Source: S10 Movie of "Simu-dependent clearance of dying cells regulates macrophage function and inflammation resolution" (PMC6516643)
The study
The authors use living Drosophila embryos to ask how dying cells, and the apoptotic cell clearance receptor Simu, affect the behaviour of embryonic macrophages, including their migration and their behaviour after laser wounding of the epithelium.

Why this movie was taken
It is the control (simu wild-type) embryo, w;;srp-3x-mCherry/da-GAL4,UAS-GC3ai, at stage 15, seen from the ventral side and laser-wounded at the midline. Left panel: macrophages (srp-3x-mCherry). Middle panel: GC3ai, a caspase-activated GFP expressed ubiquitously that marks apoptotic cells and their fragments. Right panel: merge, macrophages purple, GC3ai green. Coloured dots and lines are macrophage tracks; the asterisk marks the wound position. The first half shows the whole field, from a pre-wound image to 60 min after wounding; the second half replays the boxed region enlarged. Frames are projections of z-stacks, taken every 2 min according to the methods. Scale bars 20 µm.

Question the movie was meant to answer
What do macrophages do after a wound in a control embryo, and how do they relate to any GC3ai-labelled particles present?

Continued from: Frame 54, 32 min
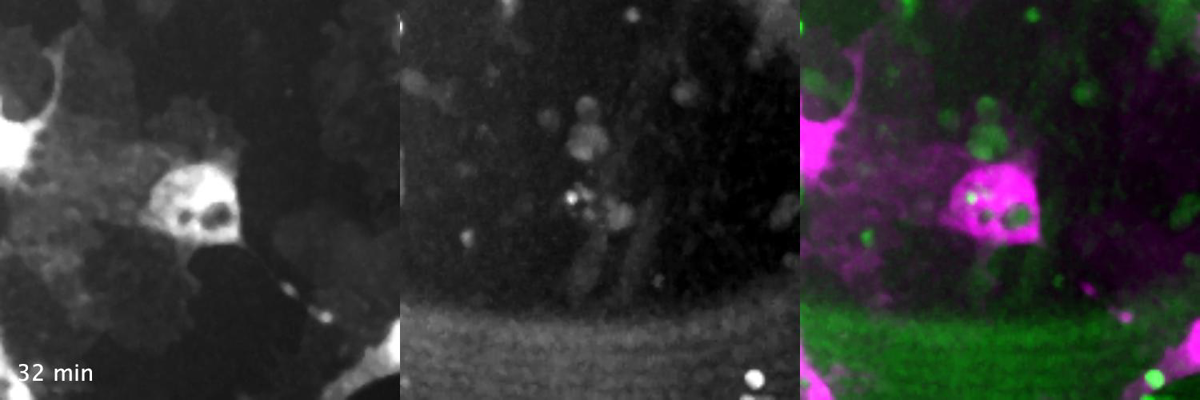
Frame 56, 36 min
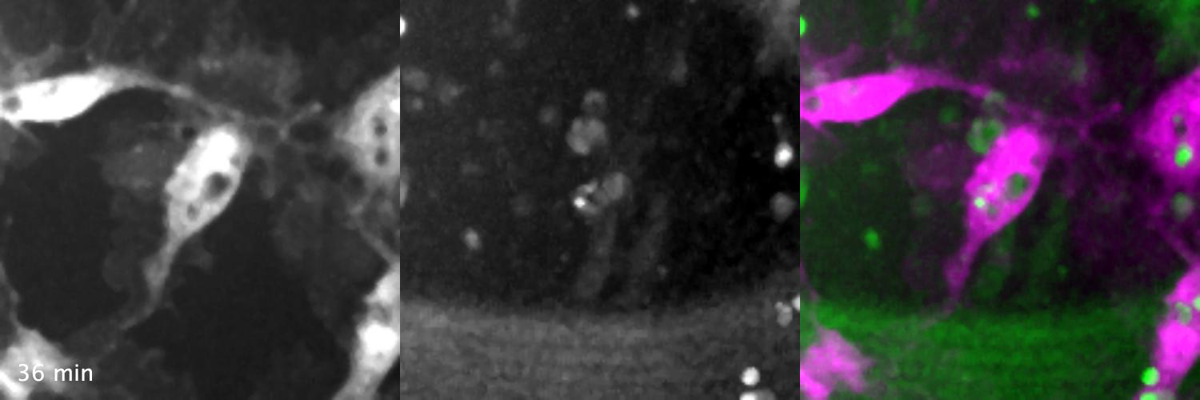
The circled dying cell is now approached from two sides, and this is the best hint of uptake so far. The heavily loaded macrophage first backs away, spreading sideways by 34 min to meet a process from its neighbour. By 36 min it has reversed into a spindle lying along the corpse, with a long tail behind. Its GC3ai phagosomes separate and regroup as the cell stretches, so they remain mobile inside it. The neighbour, blocky at 34 min, sends a slender process over the smaller lobe into a branching mesh near a newly arrived, corpse-laden macrophage.

Faint mCherry now partly rims the main lobe around a small mCherry-excluding hole filled with GC3ai. This could be a phagocytic cup forming, but a lamella folded over the corpse would look similar, and the corpse has not moved with any host.

A weak mCherry-positive oval with a bright spot reappears beside the loaded macrophage. If it is the earlier body, it was masked rather than engulfed.

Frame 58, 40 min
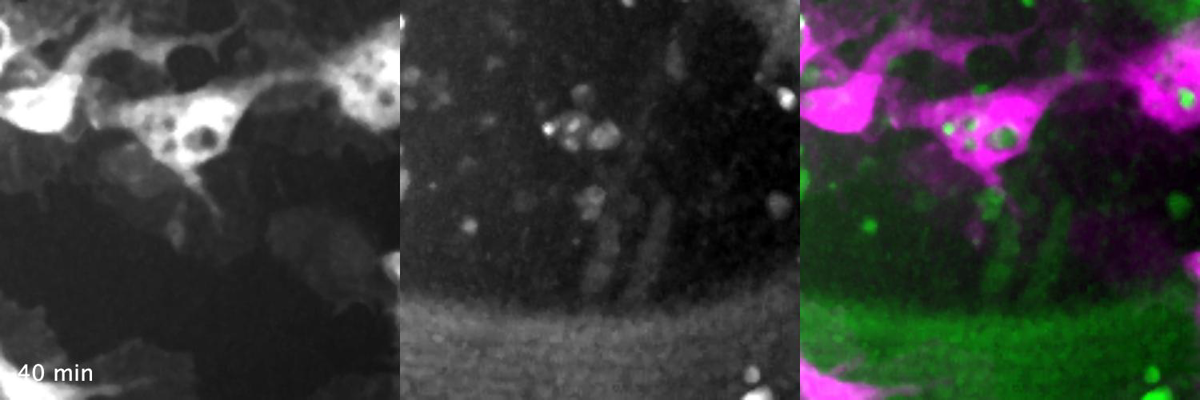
The heavily loaded macrophage crawls onto the circled dying cell, but carried cargo rather than uptake best explains what is seen. At 38 min it shortens and broadens against the corpse, whose main lobe still projects from its edge. By 40 min mCherry covers the site of that lobe, and GC3ai bodies fill mCherry-excluding compartments there. These match its earlier cargo, with one bright spot, two small bodies and a large phagosome, so no new corpse-filled compartment can be identified; a faint wider signal behind the small bodies is probably the corpse seen through the cell. The smaller lobe stays outside.

The tail breaks or retracts, leaving an mCherry bead at 38 min; a fainter piece nearer the cell at 40 min may be the same bead being drawn in. A lobed GC3ai body now appears where the macrophage had lain, perhaps a second apoptotic fragment coming into focus or cargo left behind.

Meanwhile the mesh with the corpse-laden neighbour becomes one thick bridge, so engagement with a corpse coexists with cell contact. The weak oval body persists beside the macrophage, supporting the view that it was masked earlier, not engulfed.

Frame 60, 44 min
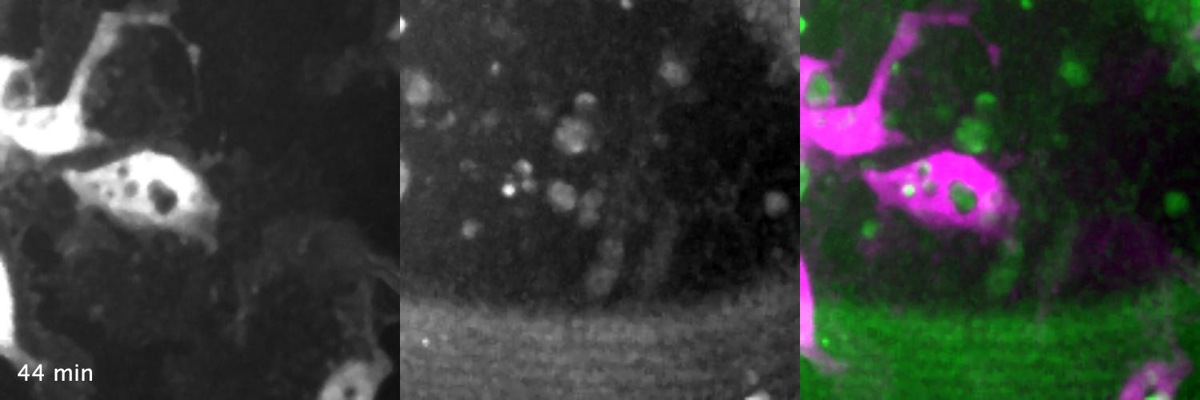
The heavily loaded macrophage crawls off the circled dying cell and leaves it behind, confirming that macrophage, cargo and corpse only overlapped in projection at 40 min. The GC3ai bodies sort themselves by motion: the large vacuole, the bright spot and the small bodies travel with the host, while the main lobe and its smaller companion stay put, overlapped at 42 min and clearly outside the cell by 44 min. The corpse still shines, so contact has again not led to clearance.

The thick bridge to the corpse-laden neighbour has thinned by 42 min to a beaded process with a free-looking end and is gone by 44 min as the neighbour withdraws, probably through adhesion failure and actomyosin retraction. The other macrophage also separates, its long process thinning to a beaded tip.

The second lobed GC3ai body also holds its position, so it is not carried cargo. The macrophage's margin now overlaps it, but after this encounter, overlap alone is weak evidence of engulfment.

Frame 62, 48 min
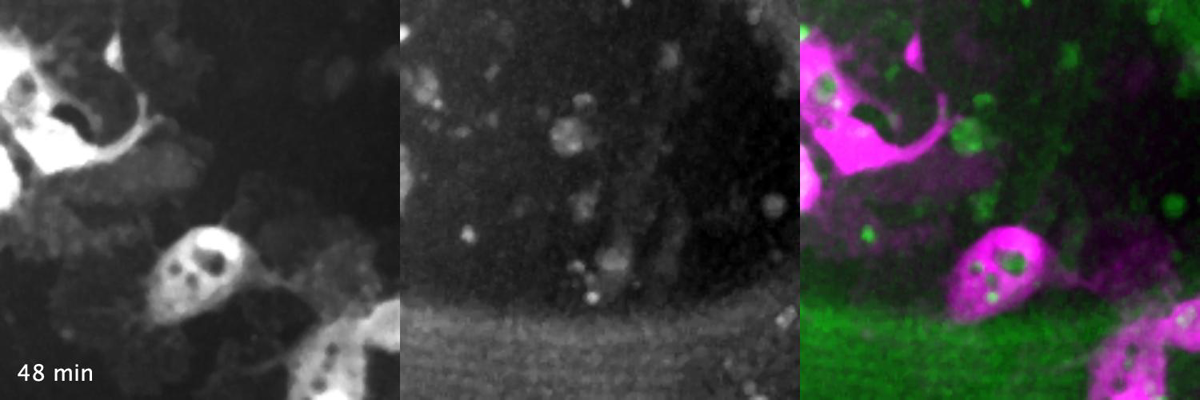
The heavily loaded macrophage moves about a cell length further from the circled dying cell, leaving two uncleared GC3ai bodies behind. At 46 min it pushes out a broad lamella while a thin spike at its rear reaches the neighbour's faint lamella. By 48 min the spike is gone, the body is a compact oval, and a fine process extends toward the macrophages entering from the far side, with contact likely but unproven. Its GC3ai phagosomes travel with it; the largest looks elongated, with cargo filling only part of it, perhaps through fusion or shrinkage of the contents. The second lobed body, overlapped at 44 min, stays put outside the cell, so that overlap was not uptake.

The neighbour instead turns toward the circled corpse. Its arched process is remodelled into a curved arm, leaving an mCherry bead that is probably a broken remnant. The arm's tip now appears to touch the corpse, while a faint lamella spreads beside it, but no rim encloses it.

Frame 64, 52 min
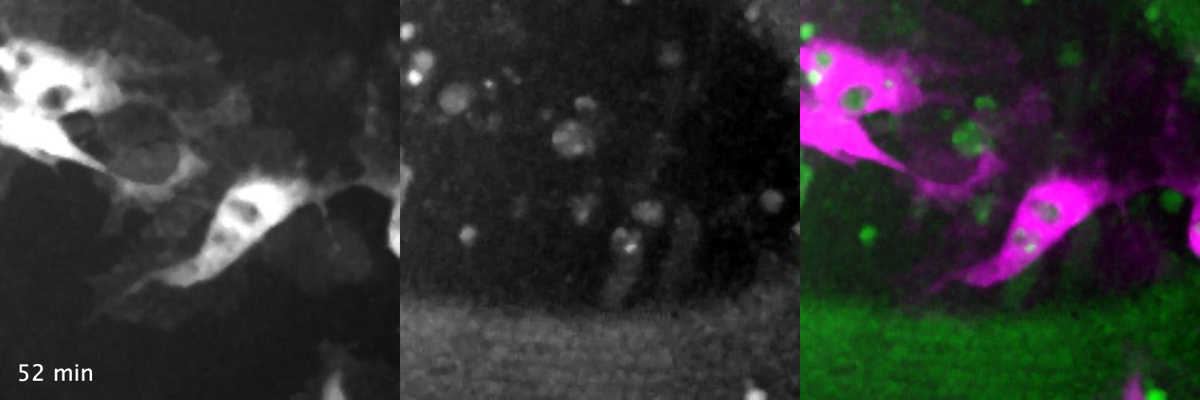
The neighbouring macrophage reaches past the circled dying cell and partly cradles it, but does not visibly engulf it. By 50 min its curved arm has swung from the corpse's side to beneath it, and by 52 min the arm is a thinner arc ending in a small fan. The arc mainly borders a weakly mCherry-positive oval, possibly the one described earlier; the corpse overlaps that oval's edge. This could be an early phagocytic cup, but exploratory remodelling is equally plausible, since no closed rim forms and the corpse stays put with its GC3ai signal. A corpse-laden companion also advances, its large GC3ai phagosome moving with it.

The heavily loaded macrophage polarises from an oval into a spindle with a tapering rear. At 50 min its frontal processes meet a mesh from the cells opposite, and by 52 min one arched strand appears to connect them as those cells largely leave view. Its phagosomes line up along the cell axis, while the second lobed GC3ai body remains uncleared.

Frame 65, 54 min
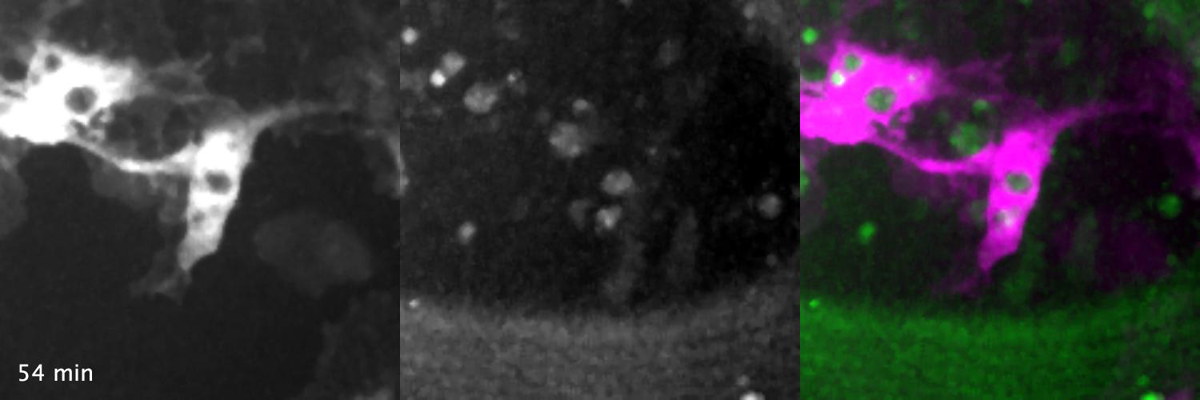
The neighbour's curved arm now meets the heavily loaded macrophage, so the two cells together frame the circled dying cell without visibly engulfing it. The thin arc thickens into a strong bridge, probably as cytoplasm flows in and the loaded cell closes the gap. A fainter lamella borders the far side of this loop, making a space much larger than the corpse. The lobed GC3ai mass stays put inside it, so this looks more like cell contact around a corpse than a fitted phagocytic cup. The corpse-laden companion also advances, its large phagosome moving with it, and its near margin becomes a lacework of small holes, perhaps from folded ruffles.

The loaded macrophage swings its axis, shortens its tail and draws its front into a long curved process toward the cells opposite, so it is pulled or polarised in several directions. Its phagosomes travel with it. The second lobed GC3ai body, dimmer now, lies against its flank but still outside.

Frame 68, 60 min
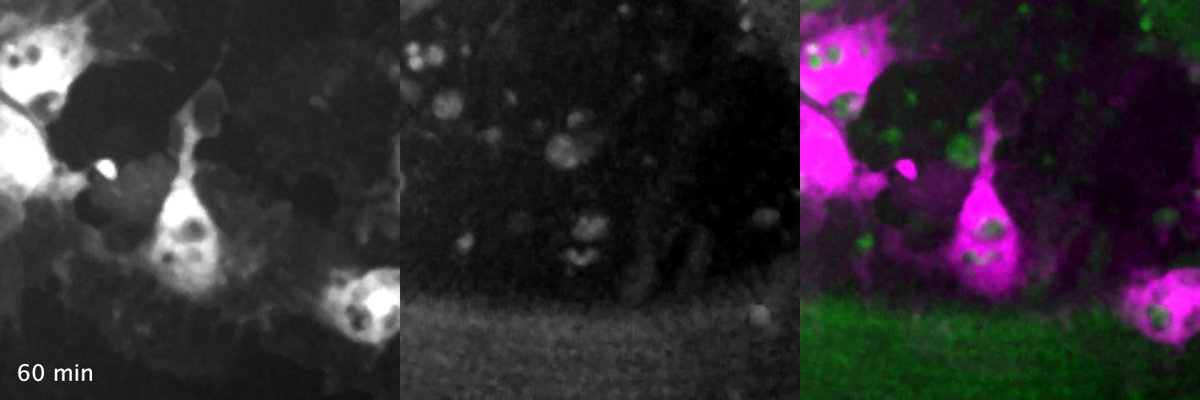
The meeting around the circled dying cell breaks up, and its GC3ai-positive lobes remain at 60 min, nearly in place and without an mCherry rim. The corpse has shifted only about 5 µm in an hour, and its signal has faded no faster than the tissue around it, so digestion is not evident. The bridge I described thins on the neighbours' side at 56 min, detaches from the loaded macrophage by 58 min while beaded threads still tie it to a neighbour, then rounds into an apparently isolated mCherry bead. Stretching probably broke both attachments, and tension in the remnant pulled it into a ball. The neighbours withdraw, exposing small GC3ai particles that may be corpse fragments.

The loaded macrophage drops its long side process, elongates beside the corpse, then becomes pear-shaped as its body moves away, a narrow tail trailing past the corpse. Its phagosomes travel with it. The second lobed GC3ai body, clearly outside at 56 min, is overlapped afterwards, so uptake is unproven. Another heavily vacuolated macrophage enters. Even with Simu intact, repeated close approaches have not cleared this corpse within an hour; this single example cannot show whether the wound delayed clearance.

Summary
Macrophages (srp-3x-mCherry) patrol beneath the ventral epithelium and clear apoptotic cells; other work shows that damaged epithelium attracts them. Before wounding they are dispersed, many packed with mCherry-excluding compartments, some holding GC3ai-positive cargo. After wounding, nearby cells converge mainly between 2 and 6 min and form a nearly complete ring by 8 min. A second set arrives between about 10 and 20 min as the space inside the ring shrinks from about 28 by 45 µm (8 min) to 13 by 16 µm (26 min). The ring opens at 32 min and becomes a compact cluster by 34 to 44 min, probably as the wound closes. The cluster persists to 60 min, so no mass dispersal is seen within the hour.

The enlarged region lies to one side of the wound. Several of its macrophages pass a nearly stationary, lobed, GC3ai-positive body, probably a dying cell, and go on to join the wound response: one by about 4–6 min, two more by about 20 min. A heavily loaded macrophage stays behind and approaches the body repeatedly, most closely at 36–42 and 54–58 min. It carries its own GC3ai-positive phagosomes with it each time and never visibly engulfs the body, whose lobes remain at 60 min.

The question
The movie answers it partly. It clearly shows rapid but partial recruitment from several directions (2–8 min), later arrivals (10–20 min) and retention (44–60 min). Most GC3ai-bright bodies near the wound lie in macrophages before wounding, and loaded cells still join. This agrees with other work in which corpse burden did not alter recruitment to wounds (PMC7612538). In the replay, macrophages leave an uncleared corpse and reach the wound (16–20 min), so such a particle does not hold all cells back here; one heavily loaded cell near it is not recruited. The companion simu mutant movie shows many more uncleared GC3ai particles and a sparser ring, but one embryo of each kind cannot show whether corpses cause the difference. Projections cannot prove contact, and whether the wound delayed clearance is unknown.

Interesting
1. The circled body outlasts an hour of close approaches and fades no faster than its surroundings. Macrophages may be satiated or drawn away by the wound, or the corpse may be poorly recognised or held by another cell, such as glia. Persistence is clear, contact less so. Single z-planes with phosphatidylserine and glial labels, plus unwounded controls, would test this.

2. Clustered macrophages develop prominent vacuoles by 54–60 min. One of two bright GC3ai loads starts to dim after about 36 min and is faint by 60 min, while the other persists, its outermost body lacking a distinct mCherry rim. Necrotic debris uptake and fusion of phagosomes holding apoptotic and necrotic cargo are known in this system (PMC7612538); uneven acidification, or cargo left outside a cell, is also possible. Confidence is high for the dimming and low for its cause. Labelled necrotic debris, endolysosomal markers and a pH-insensitive cargo label would separate these.

3. Macrophages separate through long tethers that sometimes leave mCherry beads (38, 48 and 58–60 min). In other work, colliding macrophages couple their actin networks and build up tension before repelling (PMC4398973). Tension may break adhesions and shed cytoplasm here too. Tether thinning is well supported; true shedding is less certain. Membrane and actin reporters with faster imaging, and laser cutting of tethers, would test this.

